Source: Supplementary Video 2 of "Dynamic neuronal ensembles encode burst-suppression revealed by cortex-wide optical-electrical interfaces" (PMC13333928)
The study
The authors combine a wide-field calcium imaging system (RUSH, 10 × 12 mm field, 35 stitched cameras) with a transparent 32-channel ECoG array that replaces the skull over the mouse dorsal cortex. They study burst-suppression, an ECoG pattern in which high-amplitude bursts alternate with quiet suppression periods, under isoflurane.

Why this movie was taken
To view calcium and electrical signals recorded together in a head-fixed mouse. Trials had 2 min awake, 3 min of 2% isoflurane, then recovery. Mice were probably Rasgrf2-2A-dCre/Ai148D, with GCaMP6f (brighter when calcium rises) in layer 2/3 pyramidal neurons; the genotype is not given for this movie. Left: whole field in green, with a white box. Middle and right: the boxed area in grey, labelled "Under anesthesia" and "Recovery of consciousness" (scale bars 200 µm). Below each: apparently an ECoG trace (white) over its spectrogram (time bars 10 s); a red vertical line appears to mark the current time. Imaging was at 10 Hz; playback speed is not stated.

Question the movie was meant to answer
How does calcium fluorescence relate in time to the ECoG signal in each of the two states?

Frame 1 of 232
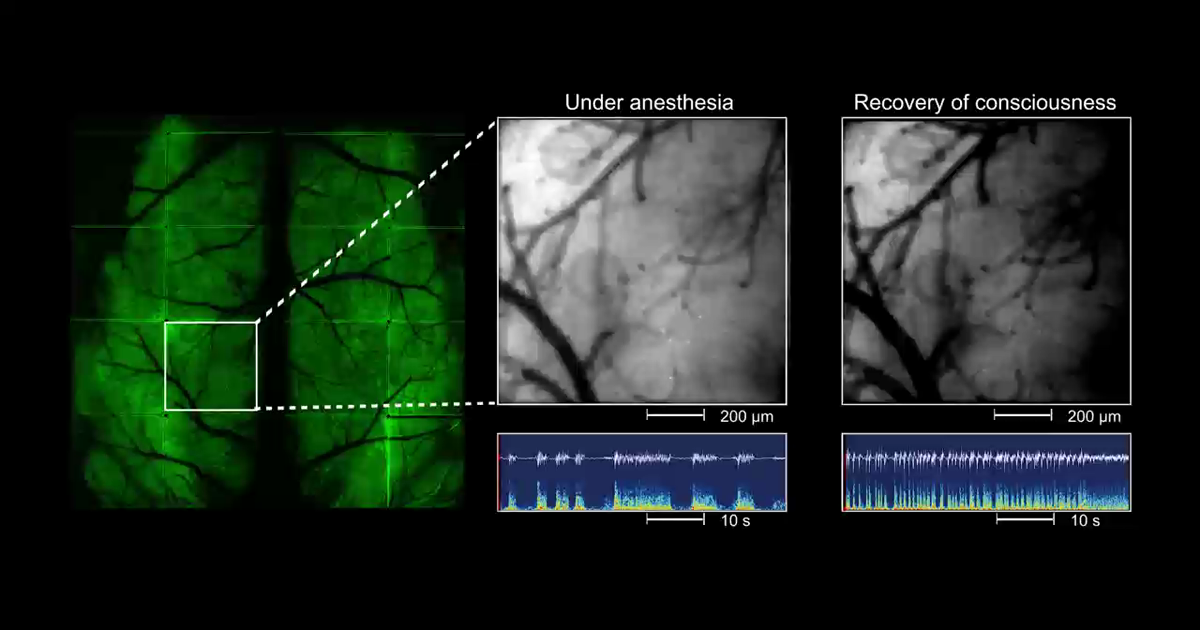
The system is the dorsal cortex of a head-fixed mouse, where layer 2/3 pyramidal neurons, probably the cells carrying GCaMP6f, exchange excitation locally, across areas and with the thalamus. When they fire, calcium enters through voltage-gated channels and GCaMP6f brightens, lagging the spikes and decaying over hundreds of milliseconds. The ECoG instead sums synaptic currents almost instantly. Surface vessels branch as dark trees over both hemispheres because haemoglobin absorbs the light, and the smooth glow between them is probably pooled signal from many somata and neuropil, with few separable cells.

Isoflurane enhances GABA-A inhibition and weakens excitatory transmission; at depth, cortex is known to alternate between silence and brief, network-wide bursts. The movie asks whether calcium in the boxed patch follows that alternation, and how this changes as the drug clears.

Both time cursors sit at the start. The anaesthetised trace opens on the last ripple of an earlier burst and then goes nearly flat, so calcium left from that burst may still be clearing; further broadband bursts, separated by seconds of quiet, are still to come. The recovering cortex enters an epoch of sharp deflections about once a second or faster, later merging into smaller, more continuous activity. Its patch looks dimmer, but display scaling or blood absorption could explain that, so only changes within each state can be read as calcium.

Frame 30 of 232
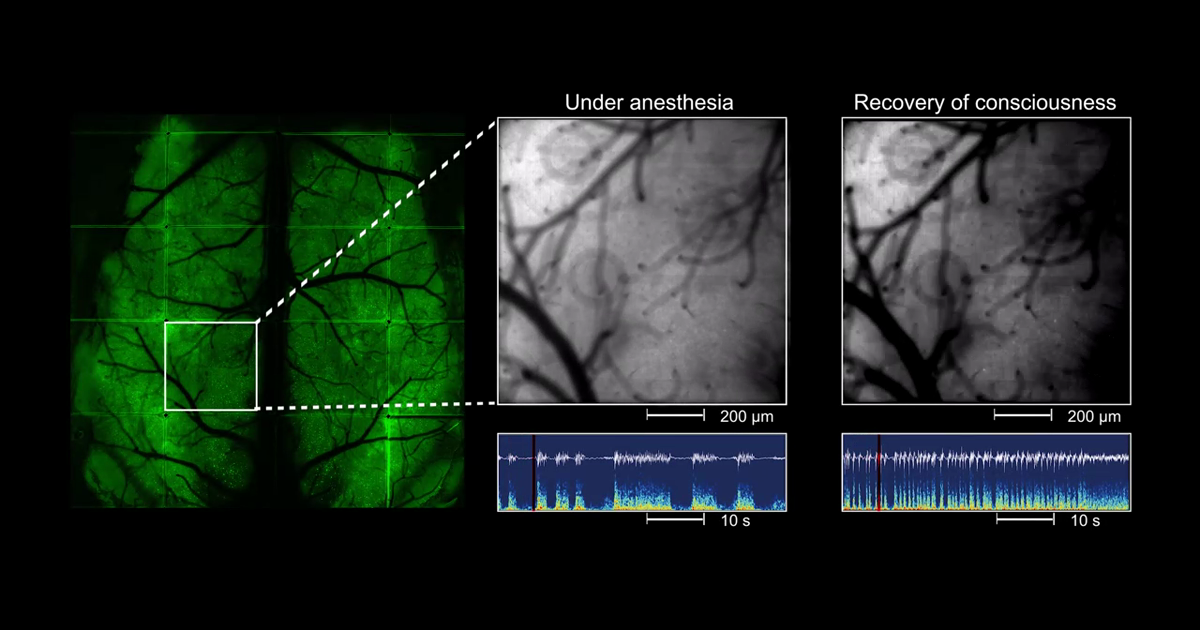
Under isoflurane, the cortex fires one short burst, and layer 2/3 calcium rises after it and drains away. The patch first dims over about 2.5 s, perhaps as calcium from an earlier burst clears, although the picture is also still settling. The ECoG burst lasts about 1.3 s; just as it flattens, the boxed patch brightens broadly by about 12% over 0.6 s, and small bright points, probably somata, emerge posteriorly. The glow then falls back over about 2 s and stays low. A synchronous volley would load many cells and their neuropil at once, and pumps would clear the calcium once firing stops. But the rise begins about 1.3 s after burst onset, longer than GCaMP6f needs, so either superficial cells join late or the cursor is not exactly aligned with the images.

The recovering cortex passes sharp deflections singly and in small groups, and its patch flickers with them: brief patch-wide rises of up to about a quarter follow deflections or groups by roughly 0.4 s. Shared volleys are therefore already reaching superficial cells.

Few cells were separable at first because the opening picture was softer; points that can now be seen at rest do not by themselves show new firing.

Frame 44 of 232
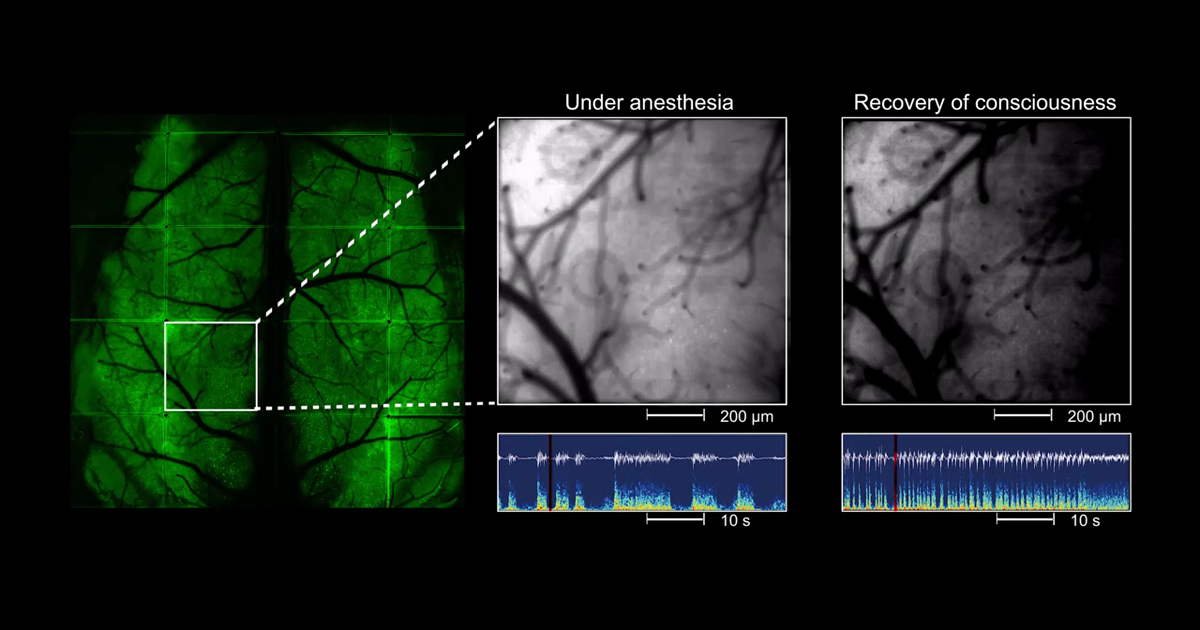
Under isoflurane, the cortex fires its second, larger burst, and layer 2/3 calcium rises only as that burst ends. Through the roughly 2 s of ECoG activity the boxed patch stays dim; as the trace flattens it brightens broadly, by about a sixth within 0.4 s, and fine bright points, probably somata, stand out in its posterior part. A synchronous volley through recurrent excitatory circuits would probably load many cells and their neuropil at once, which explains a patch-wide rise.

As with the first burst, calcium comes near the burst's end rather than its start, here about 2 s after onset. GCaMP6f rises far faster than that, so indicator lag cannot explain the delay. Superficial cells may be recruited late in these bursts, or the ECoG and images may be imperfectly aligned.

The recovering patch first flashes several times, each flash about 0.4 s after an ECoG deflection, and then dims to its lowest level so far during a gap of about 1 s without deflections. Its calcium thus falls when the electrical drive pauses, which favours lower firing over a slow rise in blood volume.

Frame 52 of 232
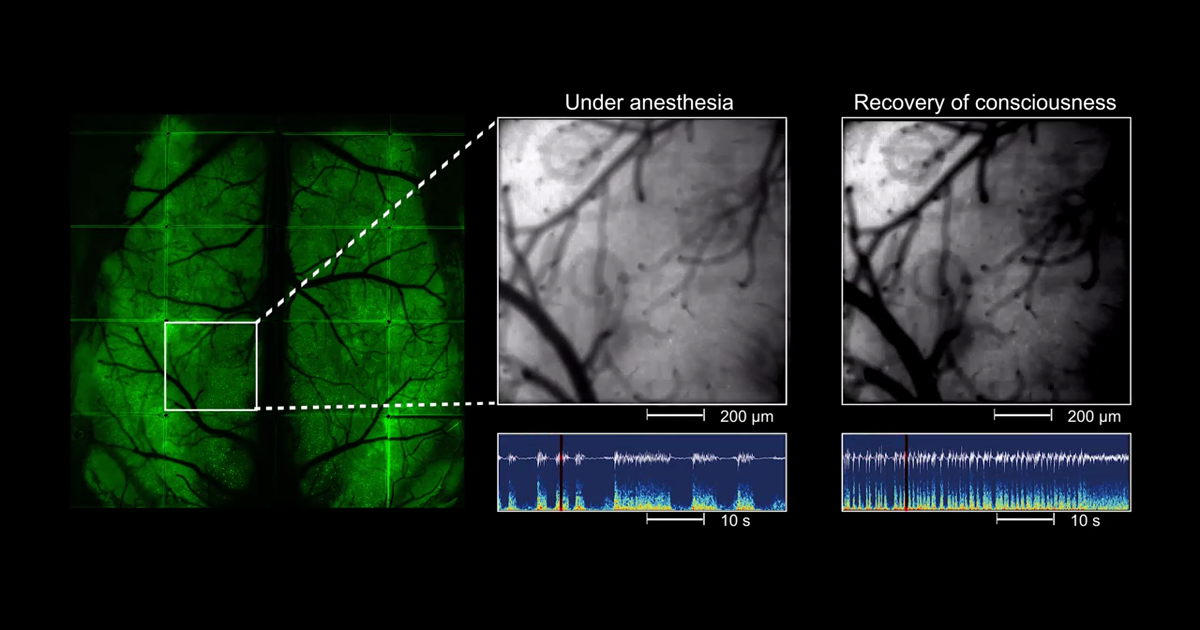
Under isoflurane, the calcium raised after the second burst peaks and then falls, although the cortex has already begun a third. The boxed patch brightens a little further for about 0.4 s in the ECoG gap, then is clearly dimmer by the end, with the cursor roughly 1 s into the new burst. Clearance of calcium and its unbinding from GCaMP6f would explain the fall. But GCaMP6f normally responds to spikes in far less than a second, so a strong volley here should have reversed it. For the third time the start of an ECoG burst brings no calcium rise, so either superficial cells are not yet firing or the cursor is not exactly aligned.

The recovering patch leaves its dim spell and flashes three times in about 1.5 s, with small points, probably somata, becoming clearer between the vessels. Deflections have resumed after the gap, and each flash follows one by roughly 0.4 to 0.7 s. That repeated delay suggests each electrical event carries a brief volley of superficial firing; blood volume changes too slowly to explain it.

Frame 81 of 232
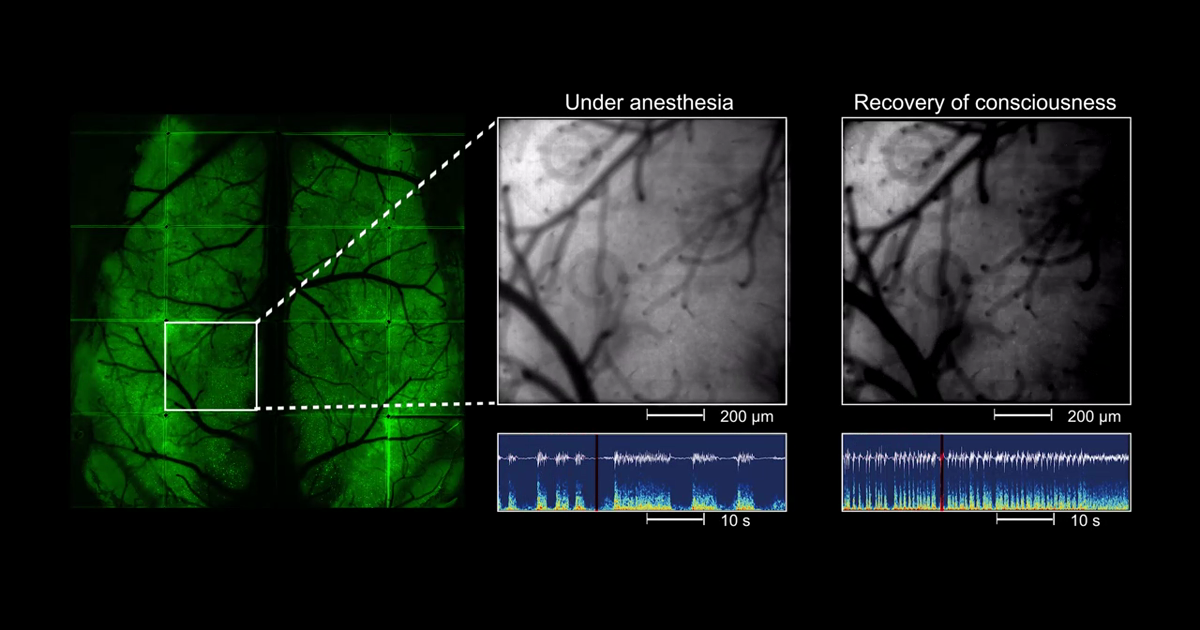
Under isoflurane, the cortex finishes its third burst, fires a short fourth, and falls silent again. Calcium in the boxed patch rises only as the third burst ends: it jumps in the first moments of the quiet gap and is highest about 0.6 s after the ECoG has flattened. All three bursts so far share this late rise, 1 to 2.5 s after ECoG onset, too long for GCaMP6f kinetics alone; late recruitment of superficial cells or inexact alignment remains possible. The fourth burst brings no rise of its own, and after more than 2 s of suppression the patch is dim, consistent with calcium clearance while firing is low.

The recovering cortex fires a series of shared volleys. Its patch flashes about every 0.6 to 0.9 s, with small points, probably somata, standing out posteriorly, and the last two flashes are the largest. Most rises trail an ECoG deflection or a cluster of them by about 0.4 s, and the final flash fades within about 1 s as the ECoG falls quiet. Flash size varies more than the delay does, so volleys probably differ in how many cells or spikes they recruit.

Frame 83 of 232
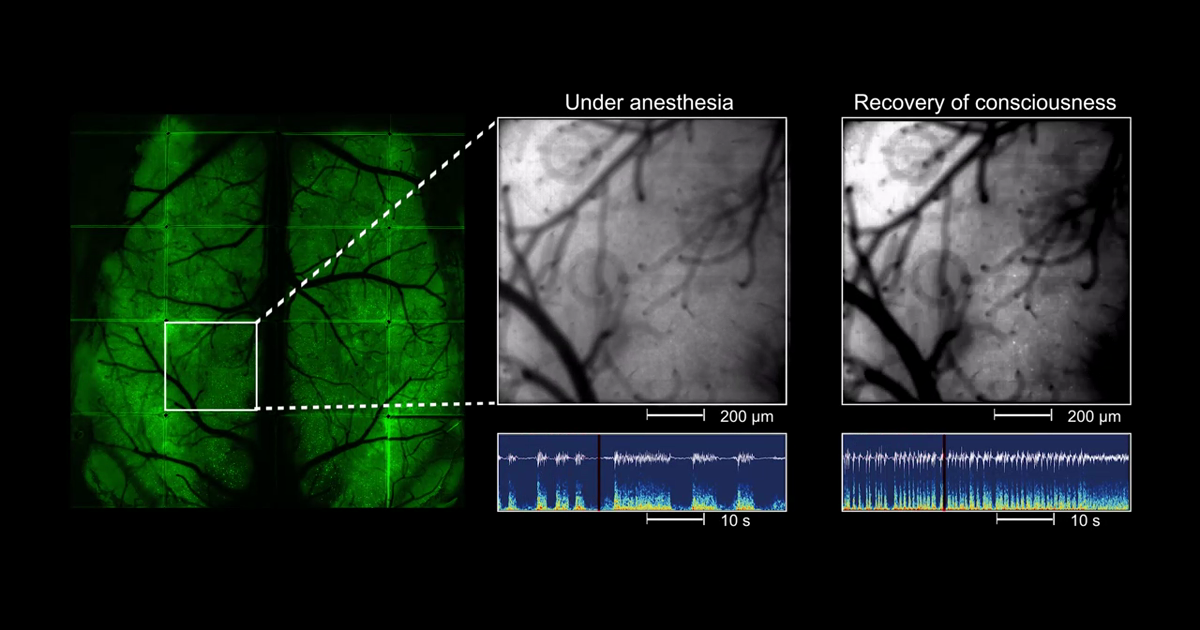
The recovering cortex fires another brief, shared volley, and layer 2/3 calcium climbs within about 0.4 s. The boxed patch brightens at each step, while many small points, probably somata, emerge between the vessels in its posterior and medial part. A synchronous volley through local excitatory connections would probably open calcium channels in many cells together, with neuropil adding the diffuse glow. Blood volume usually changes over seconds, so it explains this jump poorly, and the point-like sources favour GCaMP6f in cells.

The rise begins as the ECoG cursor passes a sharp deflection after a short quieter gap, and continues just beyond it. Because the gap isolates this deflection, it gives the clearest view so far of one deflection paired with one flash, with the same delay of about 0.4 s as before. Part of that delay could still be cursor alignment, and the peak may not yet be reached.

The anaesthetised cortex stays in suppression, its ECoG flat and its patch nearly unchanged, which fits sparse firing. That steadiness also argues against a display change shared by both patches.

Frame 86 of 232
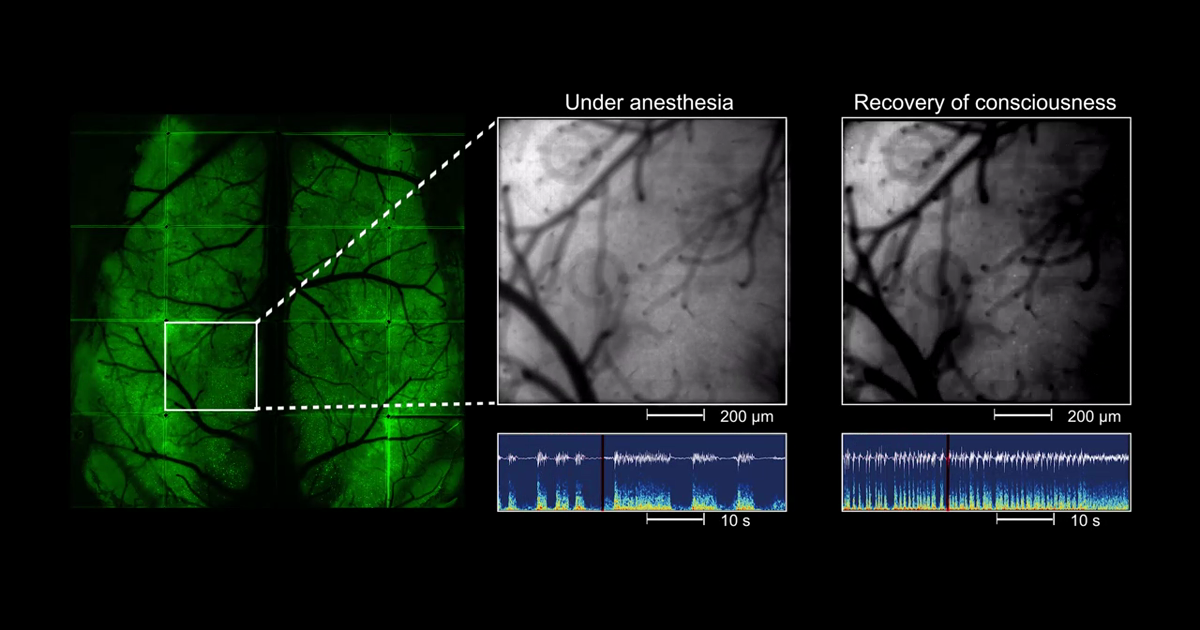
The recovering layer 2/3 network ends its shared volley, and calcium falls straight away. The boxed patch dims at each step over about 0.6 s, fastest over the first 0.4 s. The small points, probably somata, fade along with the diffuse glow, though a few posterior ones remain faintly visible. Once firing drops, pumps and buffers probably clear the calcium and GCaMP6f releases it, giving a decelerating decay over hundreds of milliseconds.

The peak left open in the last note was therefore at or near that moment, making the whole flash about 1 s long. The fall runs through a gap of about 0.6 s in the ECoG, so calcium and electrical activity stop together apart from the short delay, which strengthens the pairing of this flash with one deflection. Where deflections come closer together than about 1 s, their calcium responses should partly merge.

The anaesthetised cortex stays in suppression, with a flat ECoG and an almost steady patch, about 2 s before its longest burst. The recovering patch's fall is thus its own.

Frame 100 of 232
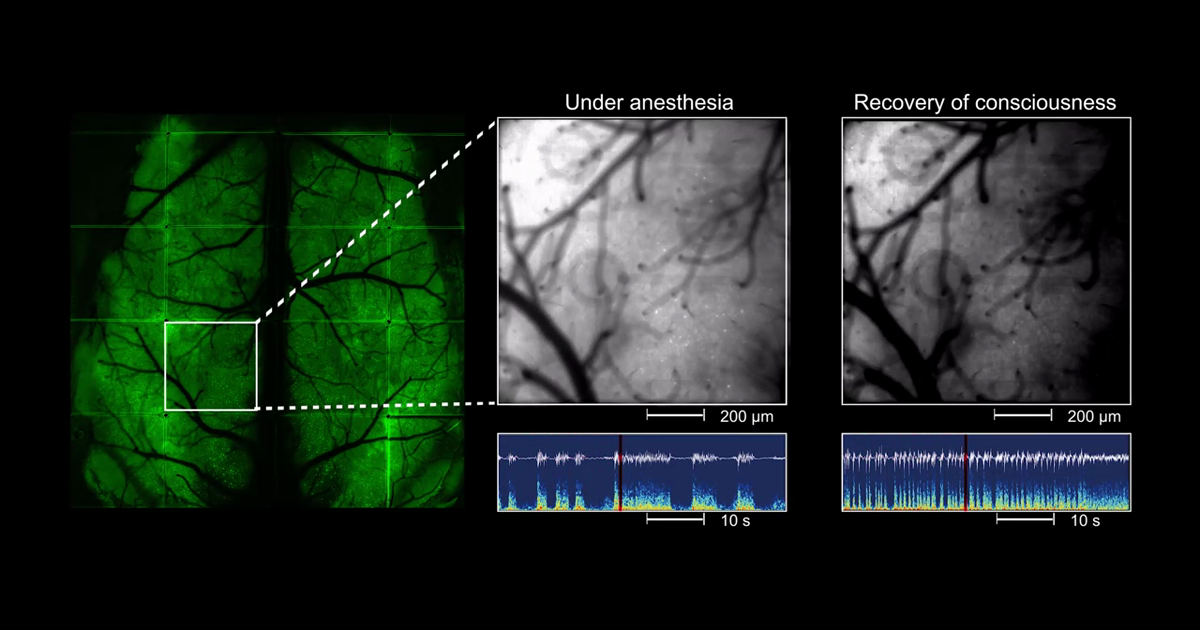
The anaesthetised cortex leaves suppression for its longest burst, and layer 2/3 calcium rises abruptly with it. After more than 1 s of near-steady glow, the boxed patch brightens broadly within about 0.4 s as the cursor reaches the burst's leading edge. Bright points, probably somata, emerge in its posterior and medial part, then become sharper and more numerous over the next second while the diffuse glow stays high. Recurrent excitation probably ignites neurons and neuropil together, and continued firing then replaces the calcium being cleared. The posterior cluster could reflect stronger local recruitment, or simply better focus or labelling there.

This onset shows no measurable lag, whereas calcium rose only as the first three bursts were ending. Neither GCaMP6f kinetics nor a fixed cursor offset explains both. A faint, slow ECoG swell in the 1 to 2 s before this burst was not evident before the earlier ones, so superficial cells here may already have been close to firing; irregular alignment is the other possibility.

The recovering patch shows only modest flashes as ECoG deflections continue, so the large rise belongs to the anaesthetised recording.

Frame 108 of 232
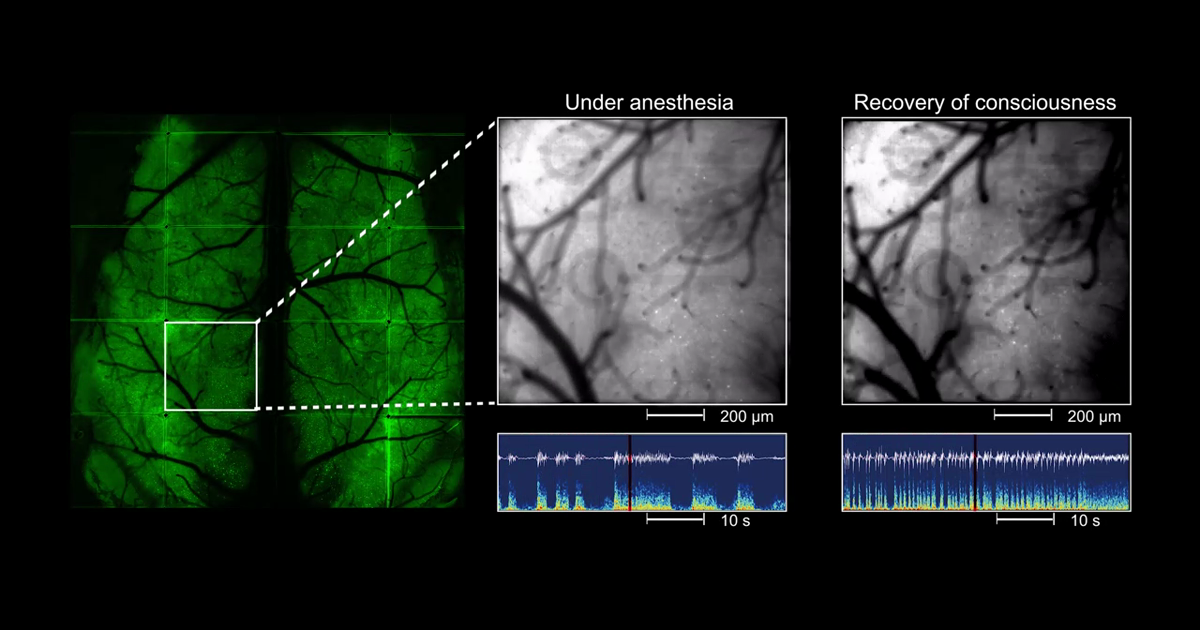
The recovering layer 2/3 network fires another shared volley, and its calcium climbs steeply. The boxed patch first dims slightly for almost 1 s, apart from one small flicker, then brightens broadly, with most of the rise packed into about 0.4 s. Many small points, probably somata, sharpen in its posterior and medial part, much where they stood out in the anaesthetised patch, so the same well-labelled or readily recruited cells may join in both states.

The small flicker follows a single modest deflection, whereas the large flash follows, again by about 0.4 s, a stronger run of ECoG activity lasting more than half a second. Calcium therefore seems graded with the electrical drive: a longer or stronger event probably brings more spikes or more superficial cells, rather than some deflections recruiting the patch and others missing it.

In the anaesthetised cortex, the long burst continues and the patch stays bright, slipping only slightly from its early level. Sustained firing probably offsets clearance, perhaps less vigorously than at ignition. The flash is therefore specific to the recovering recording.

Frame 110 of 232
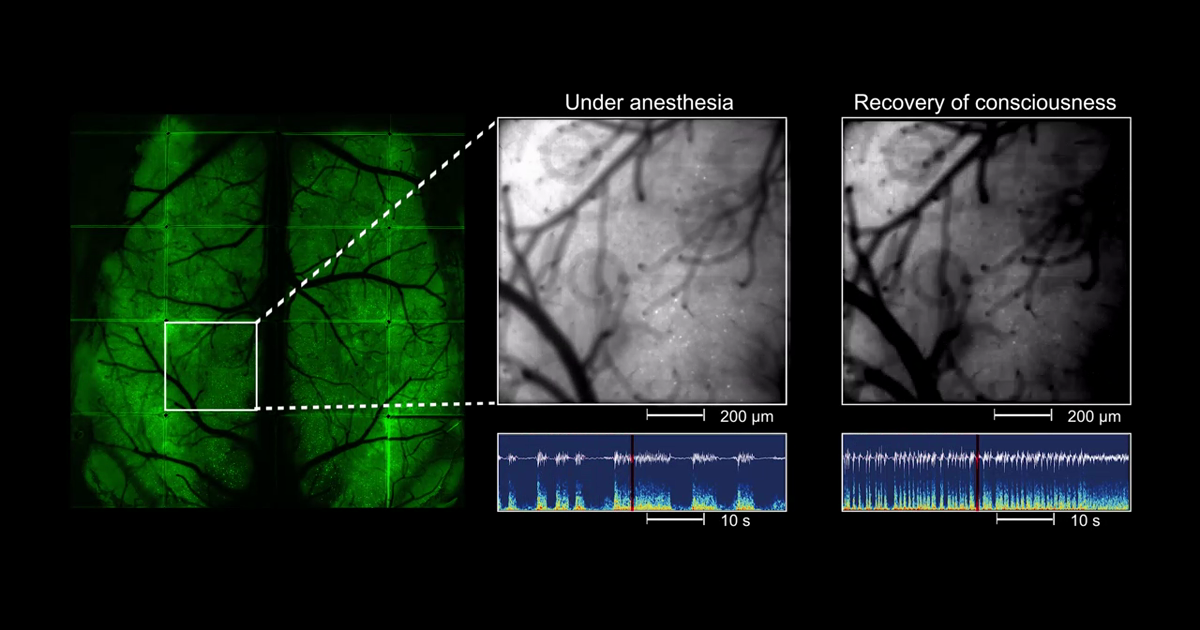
The recovering layer 2/3 network has ended its shared volley, and calcium drops within about 0.4 s. The whole boxed patch dims at both steps, the second almost as steep as the first, and the posterior and medial points, probably somata, fade until only a few remain faintly visible. GCaMP6f is known to lose half its signal in a few tenths of a second or less after brief firing, so a fall this fast suggests that few new spikes are replacing the calcium being cleared. Rising blood volume would be too slow to cause most of it.

The ECoG went quiet just before this fall and begins a new deflection only at its end, so the drop fits the same short delay between electrical and calcium activity.

The anaesthetised patch stays bright, even slightly brighter, with its posterior points sharp, as the long burst continues. Calcium is thus held up by sustained bursting under isoflurane, but comes in short pulses in recovery.

